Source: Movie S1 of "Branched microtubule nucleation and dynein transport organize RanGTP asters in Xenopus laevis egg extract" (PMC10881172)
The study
The authors use meiotic M-phase (CSF-arrested) Xenopus laevis egg extract, a cell-free cytoplasm without intact cells. They add constitutively active RanGTP, which triggers microtubule nucleation, including branching from existing microtubules, and ask how this nucleation and the minus-end-directed motor dynein together affect microtubule organisation.

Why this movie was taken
It is part of the basic comparison of the RanGTP reaction with and without dynein activity. Left panel: extract with RanGTP (control). Right panel: extract with RanGTP plus the dynein inhibitor vanadate (0.5 mM in the methods). Microtubules are labelled with Atto647-tubulin; contrast appears inverted, so darker means more tubulin. Extract was squashed between passivated glass, about 20 µm thick, and filmed by live spinning-disk confocal as z-stacks every 15 s; whether frames are projections is not stated for this movie. The printed clock runs from 5.0 to 23.0 min, probably counted from the start of the reaction (not stated). Scale bar 50 µm.

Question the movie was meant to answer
How do the shape, size and arrangement of microtubule structures change over time in RanGTP extract, and does inhibiting dynein alter this?

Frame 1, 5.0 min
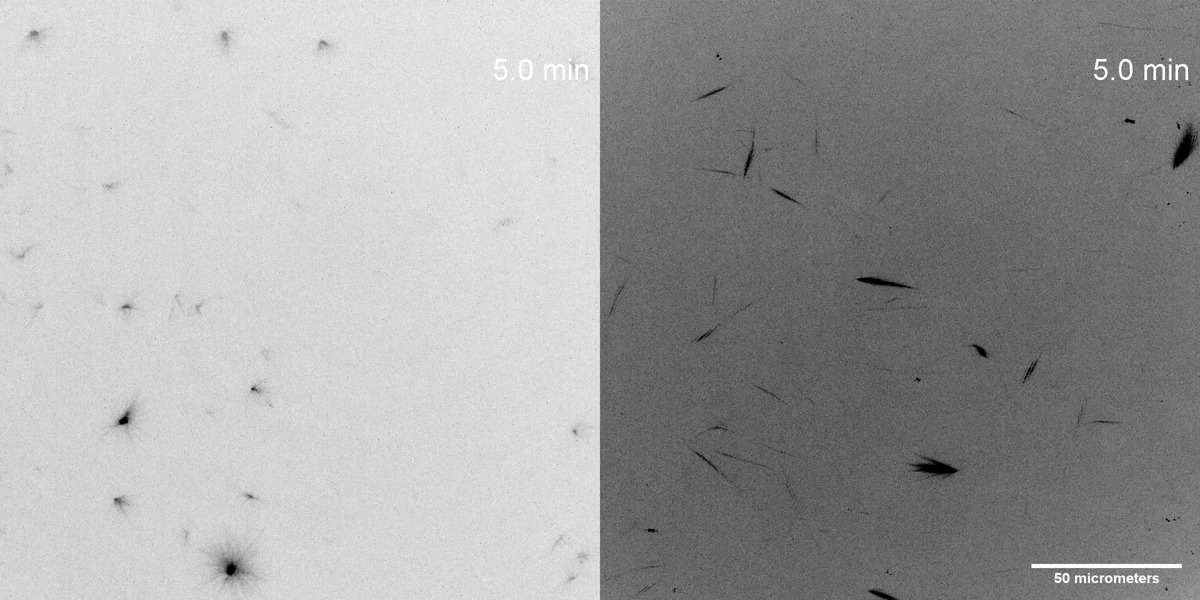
This is M-phase egg cytoplasm assembling microtubules without centrosomes, chromosomes or cell boundaries. From other work, RanGTP releases assembly factors such as TPX2 from importins, and augmin recruits γ-tubulin ring complexes to the sides of existing microtubules. Daughters then grow at shallow angles with the mother's polarity, so branching alone should yield fans with plus ends splayed outward. Dynein, working with NuMA, carries microtubule minus ends along neighbouring microtubules toward their minus ends and gathers them into poles. The experiment asks what branching builds with and without that gathering force; vanadate also inhibits other ATPases, so it is not a perfectly specific test.

By 5 min, nucleation is under way in both reactions, but the architectures already differ. In control extract, microtubules converge on compact, tubulin-dense foci: many are small, one-sided tufts, while the largest is a nearly radial aster, its minus ends presumably at the centre. With vanadate, microtubules form straight, needle-like bundles, a few thick and frayed at one end, as expected of polar branched arrays whose minus ends are not pulled to a point. Assemblies of very different sizes coexist in each reaction, probably because nucleation began at different times. Most remain separate, and the panels' different contrast prevents comparing polymer amounts.

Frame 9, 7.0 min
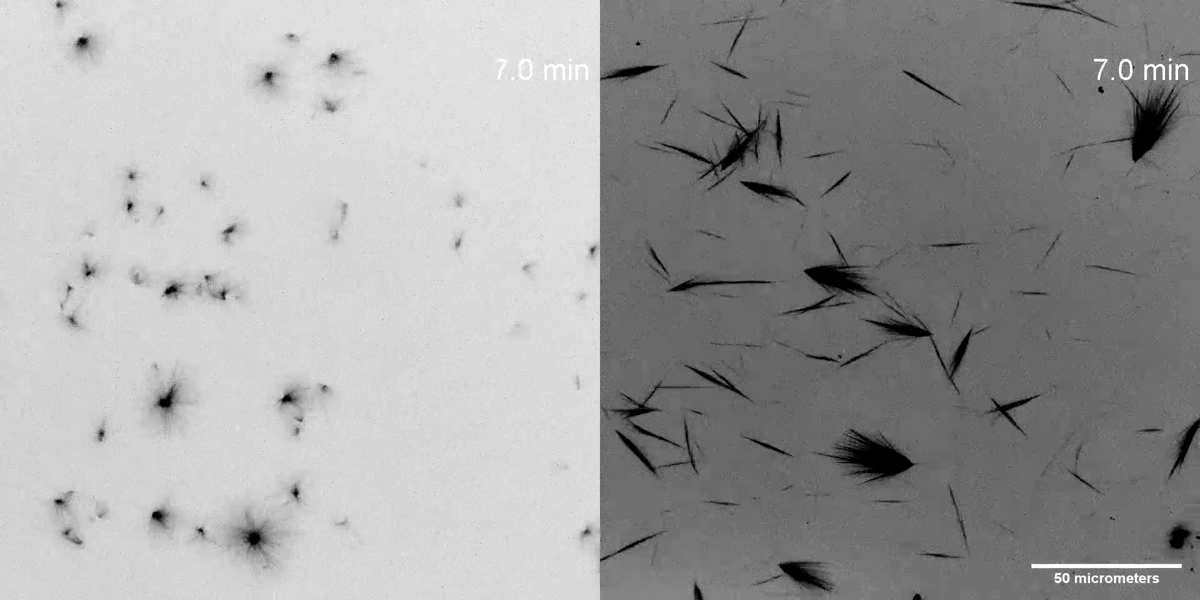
Branching is now amplifying both populations, and the lack of dynein activity changes the shape of what is built more than whether it is built. With vanadate, thin needles thicken and the largest bundles open into fans, each with one tapered end and one splayed end. One lengthens from about 16 to 28 µm, roughly 6 µm/min, a plausible rate for plus-end growth combined with successive branching. The fans point in different directions, so flow did not simply comb them. Presumably the minus ends lie at the tapered end, as shallow-angle, polarity-preserving branching predicts. Nearby bundles touch or cross but keep their angles rather than collapsing into foci.

In control extract, more foci appear and existing ones enlarge. One lopsided tuft acquires microtubules on all sides by about 6 min, probably as dynein clusters and reorients minus ends while branching supplies new microtubules. Several foci lie close together, yet no clear merger occurs; their shared drift is probably bulk flow, not attraction.

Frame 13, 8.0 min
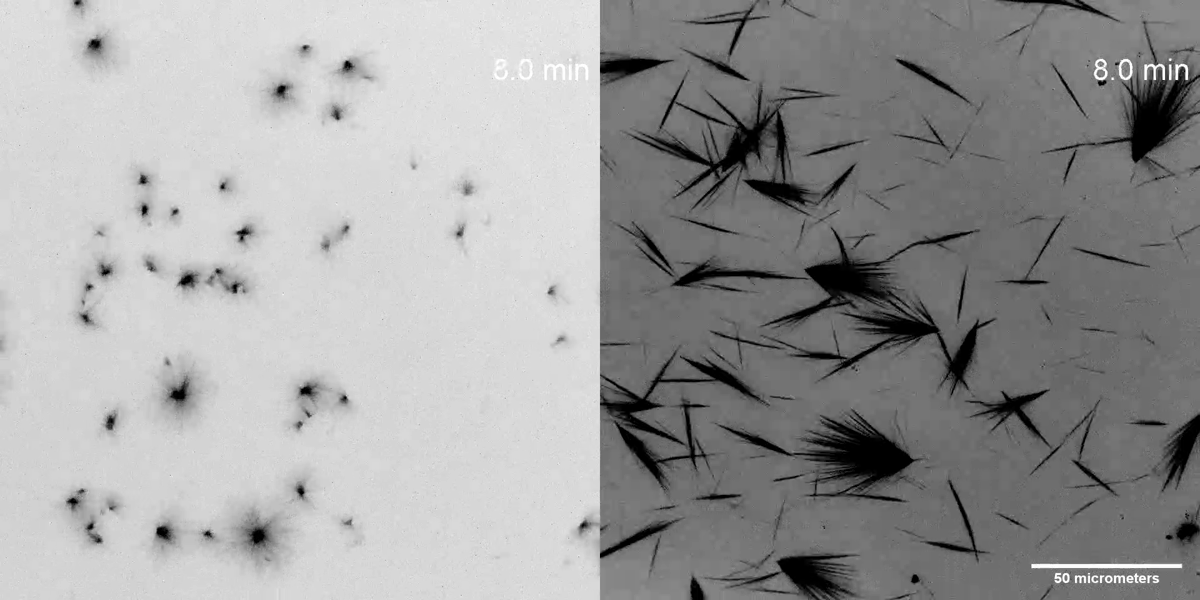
Without dynein activity, plus-end growth and continued nucleation now dominate. The largest fan keeps its tapered tip almost fixed while its splayed edge advances roughly 10 µm in a minute and acquires many more rays. Because growth is confined to that edge, this strengthens the inference that plus ends point outward and minus ends sit near the tip. New needles also appear in open cytoplasm, so fresh nucleation accompanies branching on older arrays. One long bundle reaches a neighbouring fan's tip, yet neither visibly reorients: contact alone does not focus these arrays.

In control extract, hazy or lopsided tufts condense into sharper foci, and the larger asters become rounder with wider halos. Dynein is probably drawing minus ends inward while plus ends keep growing outward. Focusing remains local: much of the field shifts a few micrometres in a similar direction, suggesting bulk flow, while the three foci around the largest aster keep nearly the same spacing and do not merge.

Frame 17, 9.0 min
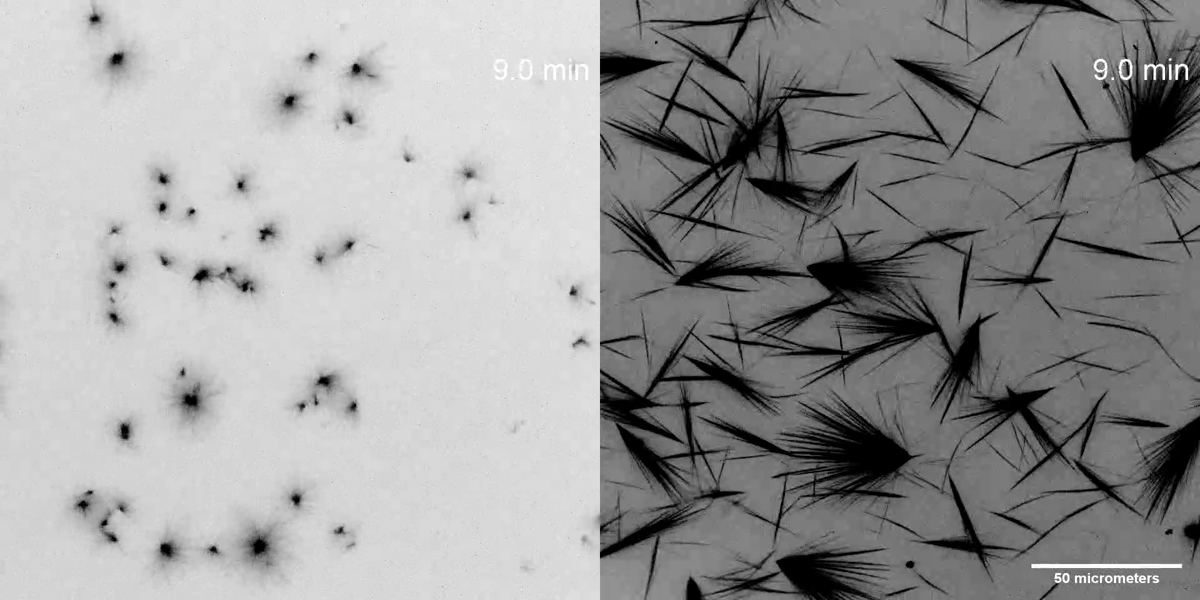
Without dynein activity, the arrays now grow into each other's space without pulling on one another. Fans gain longer, denser rays at their splayed edges while the tapered tips of the largest ones stay in place. The upper-right fan is no longer strictly one-sided, because a spray of thin microtubules now runs out beyond its tip, either separate needles or growth directed the other way. Fresh needles and long, gently curved bundles fill cytoplasm that was open a minute ago, so nucleation away from the big fans continues. Crossings multiply, yet the needles keep their varied angles; overlap alone still produces no poles.

In control extract, small foci sharpen, and some groups tighten slightly: the satellite beside the central aster closes from about 12 to 10 µm, and a chain of tufts shortens by about 1 µm. Dynein sliding along shared microtubules could do this, but the changes are small and no foci merge. Larger movements look like uneven flow: foci shift up to about 9 µm in differing directions, and one group turns roughly 30° while largely keeping its spacing, perhaps held by thin microtubule links. Whether dynein drives this flow cannot be told here.

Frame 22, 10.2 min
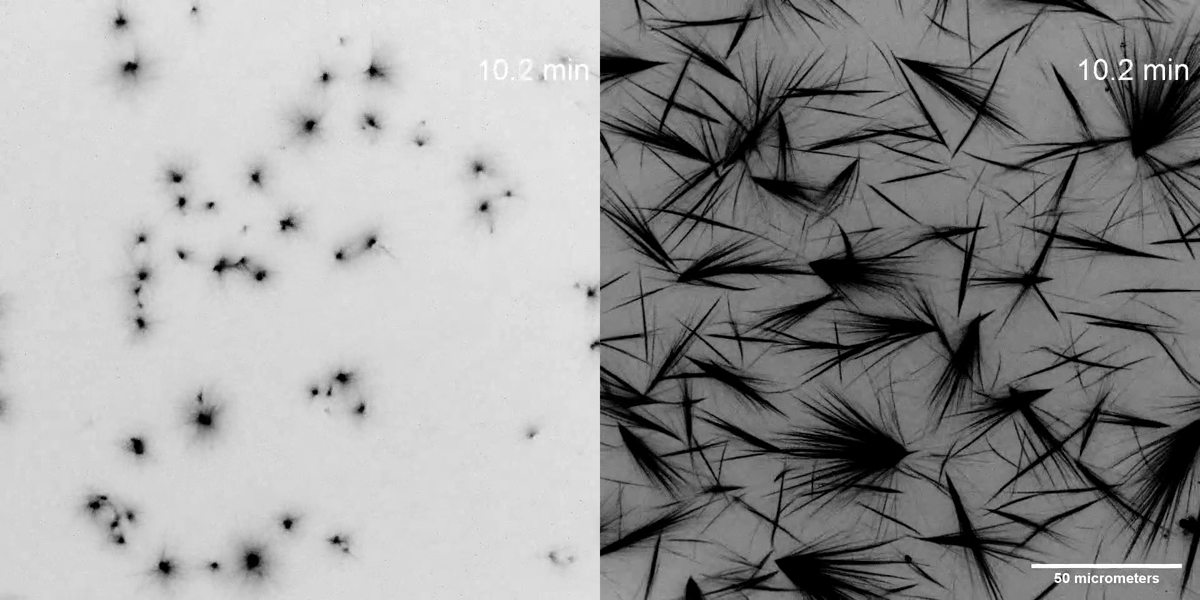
In control extract, neighbouring foci are now being drawn together, which strengthens the earlier tentative case for attraction. The satellite beside the central aster closes steadily from about 10 to 7 µm, roughly 2 µm/min, and the tufts of the chain above it, visibly bridged by microtubules, also pack slightly closer. The largest bottom aster is approached from two sides at once, by one neighbour from about 20 to 17 µm and by another from about 31 to 30. On average, foci closer than about 12 µm approach while widely spaced ones do not, which a single uniform drift cannot produce. Dynein held at one focus and walking toward the minus ends of a neighbour's microtubules would produce such a short-range pull, although local convergent flow is not excluded. Foci nonetheless remain separate. A faint tuft at the sparse right side condenses to a point, so local focusing continues there too.

Without dynein activity, the plus-end-out arrays keep filling open cytoplasm: fans gain rays, needles lengthen and thin new ones appear. The largest fans' tips hardly move, while the spray beyond the upper-right fan's tip lengthens. Crossings thicken but keep their angles, so added polymer and contact still do not generate convergence.

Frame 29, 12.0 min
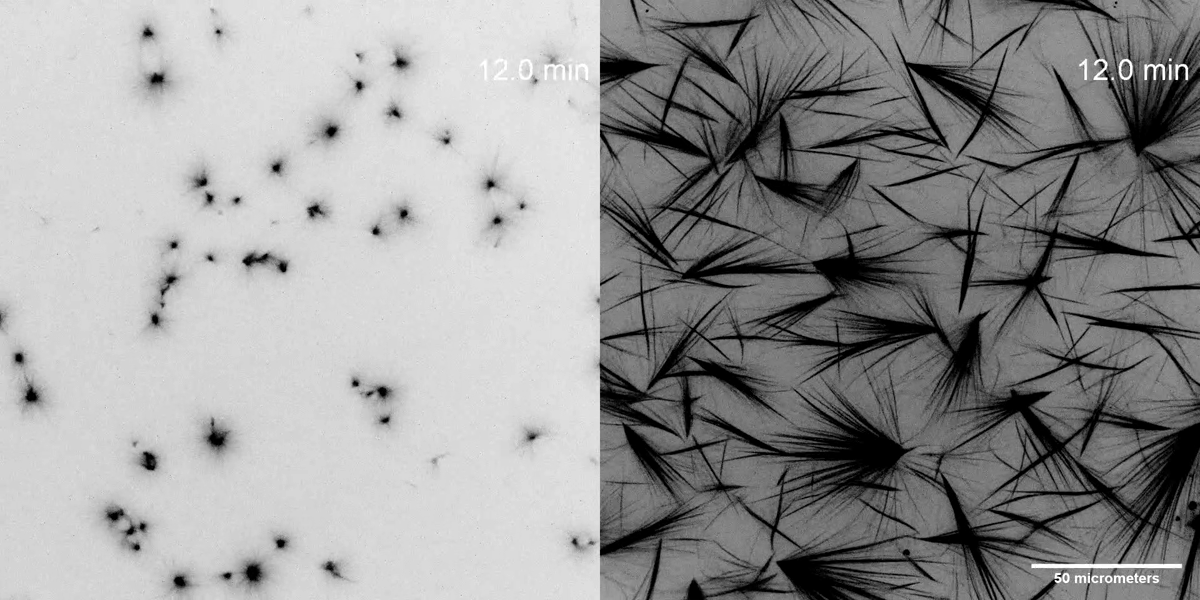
In control extract, asters are now being gathered into groups. The largest bottom aster is the clearest case: neighbours keep approaching it from both sides, one from about 30 to 25 µm and another from 17 to 13 µm, roughly 2-3 µm/min. Dynein probably reels in overlapping microtubules between asters, although convergent flow remains possible. In the four-focus group, a tiny tuft is pulled from about 6 to 4 µm from its larger neighbour. Bridged chains shorten, and the central aster's satellite closes more slowly, to about 6 µm. Contraction is regional: the bridged chain and the central aster move apart, so the network is not pulling together as one unit.

Without dynein activity, arrays barely rearrange. Most fan tips stay put, rays thicken modestly, and the largest fan's edge hardly advances. Soluble tubulin may be running down, since the tubulin haze between arrays is weaker than at 7 min. The dense apex of the upper-left array begins to fray, with a narrow pale slit at its tip by 12 min, the first sign that an unfocused apex is not permanently stable. Crossings still do not contract.

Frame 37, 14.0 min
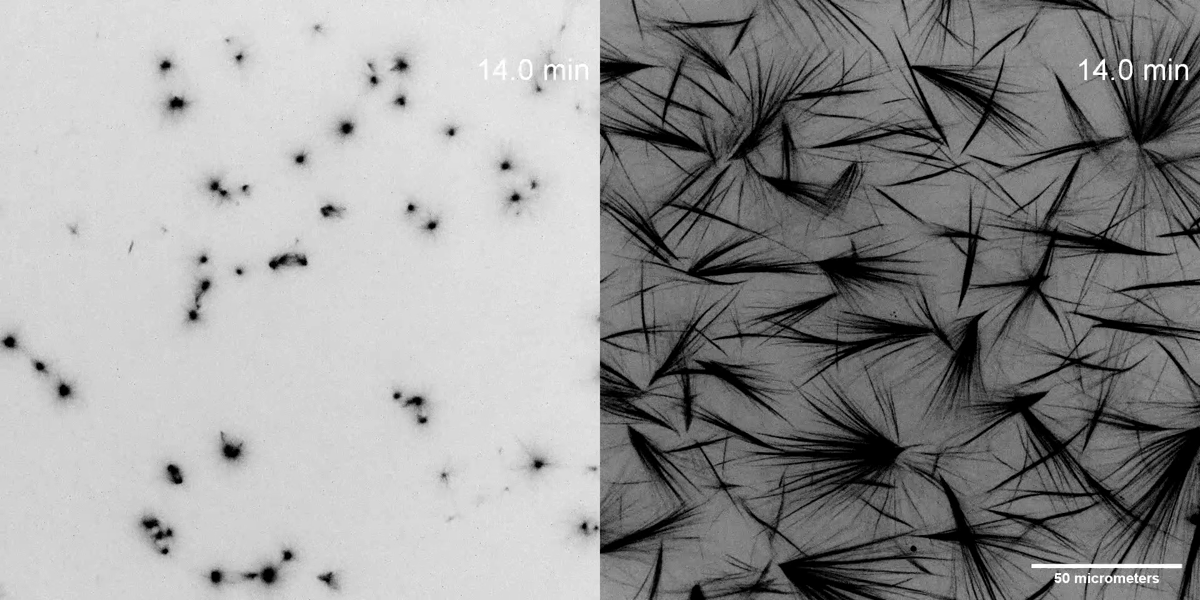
Dynein activity is probably now making the control network coarser: asters contract into tight local clusters. Three neighbours approach the largest bottom aster from different sides, from about 25 to 18, 13 to 9 and 26 to 20 µm. That approach on several sides fits dynein reeling in overlapping microtubules better than uniform drift, though convergent flow is not excluded. The bridged vertical chain shortens from about 26 to 19 µm, and the foci at the left edge swing round and draw closer together along a visible bridge, as a link under tension might.

The compact double focus left of the central aster absorbs a small tuft by about 13 min, the first clear merger. Contraction remains regional: the gap between the bridged chain and the central aster widens slightly. Control halos thin while the cores stay dense, which suggests that peripheral microtubules are lost or drawn in.

Without dynein activity, growth has stopped: fans and crossings barely move, and their dense overlaps still generate no visible contraction. The apices of the two large upper arrays are paling, most clearly at the upper left, where the slit has become a gap between facing ray bases. Loss of minus-end segments or outward sliding could do this.

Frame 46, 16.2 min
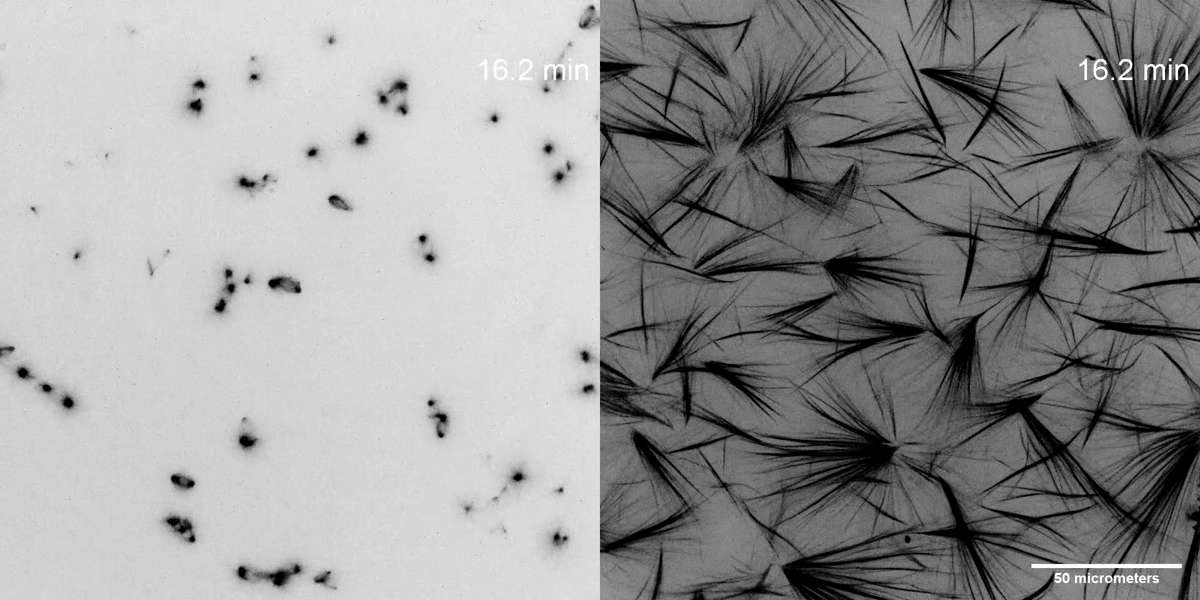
In control extract, clusters of asters are now condensing into compact bodies with two dense ends. The short three-tuft chain near the centre shortens only slightly, from about 12 to 11 µm, and becomes a closed barrel with a paler middle; the double focus beside the central aster also becomes an oval with a paler middle, and a small lens forms above. They resemble the small bipolar spindles known from other RanGTP reactions. Dynein probably gathers minus ends into poles while a plus-end-directed motor such as kinesin-5 holds them apart, but polarity is not visible here. Contraction continues elsewhere: the largest bottom aster and its two near neighbours are drawn into one elongated cluster, closing from about 18 to 12 and 9 to 7 µm, an upper pair closes from about 13 to 7 µm, the vertical chain beside the central barrel from 19 to 12, and the gap between that chain and the barrel from about 30 to 20.

Without dynein activity, most fans persist, but the apices of the two large upper ones now open into pale gaps. In the upper-right fan, the inner ends of the dense rays withdraw from about 4 to 11 µm from the original tip while the outer margin does not advance, so net loss near the minus ends explains the opening better than intact microtubules sliding outward.

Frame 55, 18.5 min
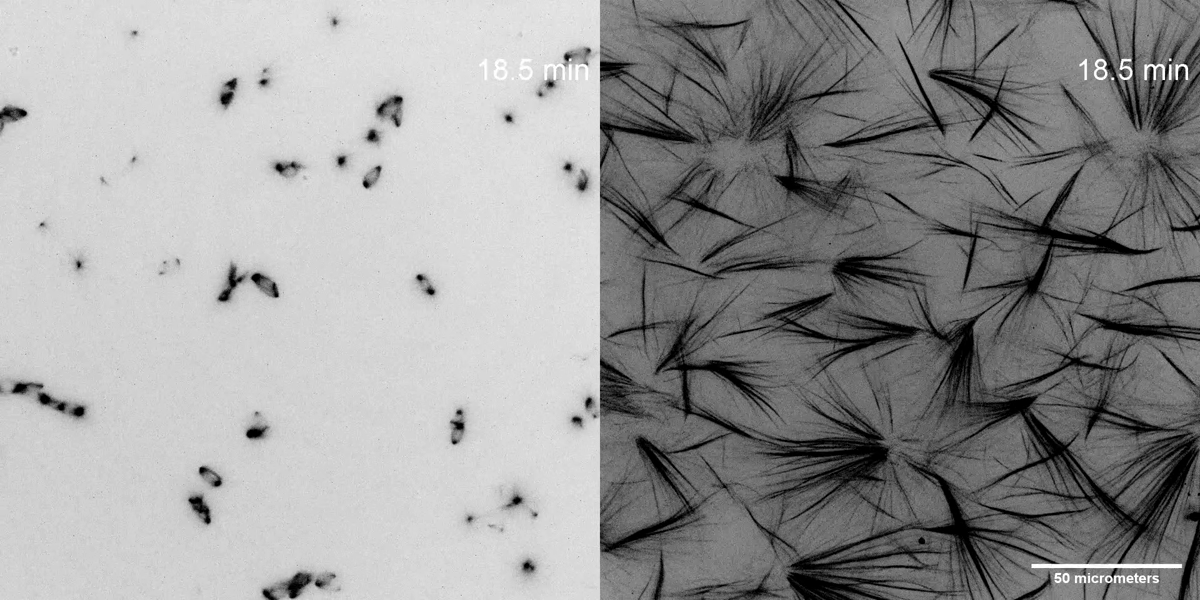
In control extract, asters are consolidating into small spindle-like bodies, which are now themselves being pulled together. The barrel tilts and moves toward the neighbouring chain, closing from about 20 to 12 µm (roughly 3.5 µm/min), while the chain and a small focus between them condense into a branched body. The small spindle above swings through most of a right angle as it nears the foci beside it. That would fit dynein pulling harder on one pole, though local flow could also turn it.

The upper three-focus cluster fills in along its edges and becomes a triangle with a paler middle, like a multipolar spindle. Pole number therefore probably reflects how many asters joined. Distinct poles persist, so something presumably resists complete collapse.

Without dynein activity, the pale gaps at the apices of the largest arrays widen, and the large lower fan starts to loosen too. In the upper-right fan, the ray bases withdraw further, from about 11 to 15 µm from the original tip, while the outer margin stays near 27-28 µm and the rays fade along their length. Apical loss therefore adds to a more general thinning; outward sliding of intact microtubules should have pushed the margin out. Crossings still do not contract.

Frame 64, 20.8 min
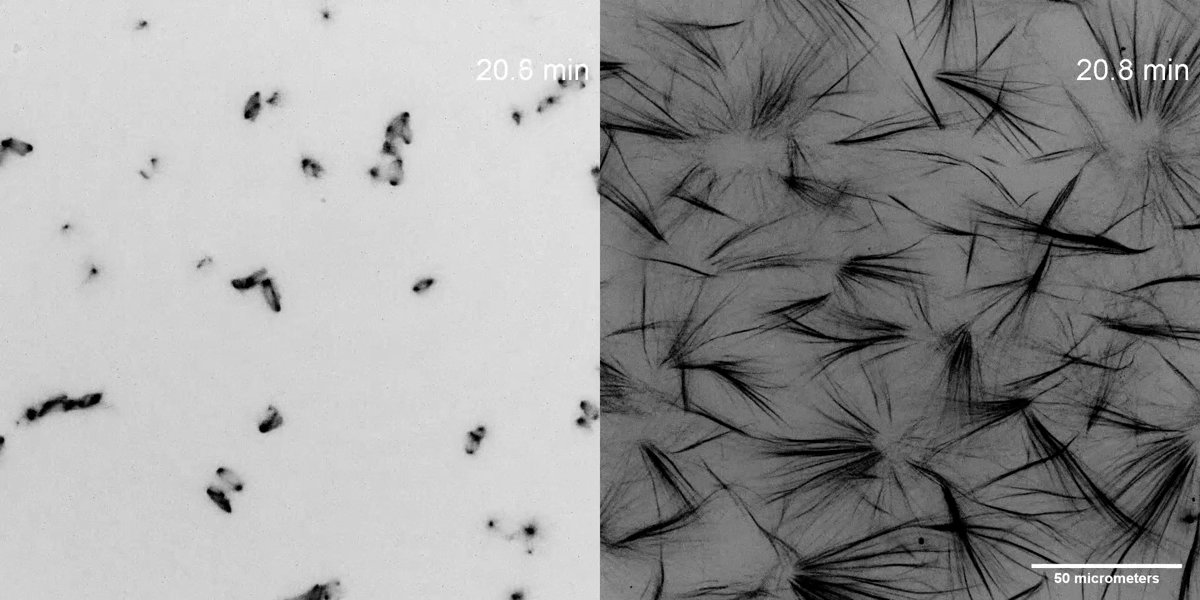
In control extract, the spindle-like bodies are now being joined pole to pole. The central barrel's near pole meets the branched body beside it, and the pair folds into a chevron while the barrel stays about 10 µm long. Inter-body pulling, probably by dynein gathering minus ends of both structures into a shared pole, therefore brings bodies together without flattening each one. Elsewhere, two tiny tufts close from about 12 to 6 µm, the lower-left pair from 12 to 7 µm, and the lens-shaped body approaches the triangular one from about 23 to 16 µm, gaining a small focus at its side.

An isolated small spindle turns through most of a right angle with no visible partner. That weakens my earlier suggestion that uneven dynein pull turned another spindle; flow can probably do it.

Without dynein activity, the lower fan's apex loosens further and a gap opens between two touching central fans. The outer margins of the large fans do not advance, and those of the upper-right and lower fans fade back by a few micrometres, so net microtubule loss, strongest at the apices, now explains the change better than outward sliding. Crossings still do not contract.

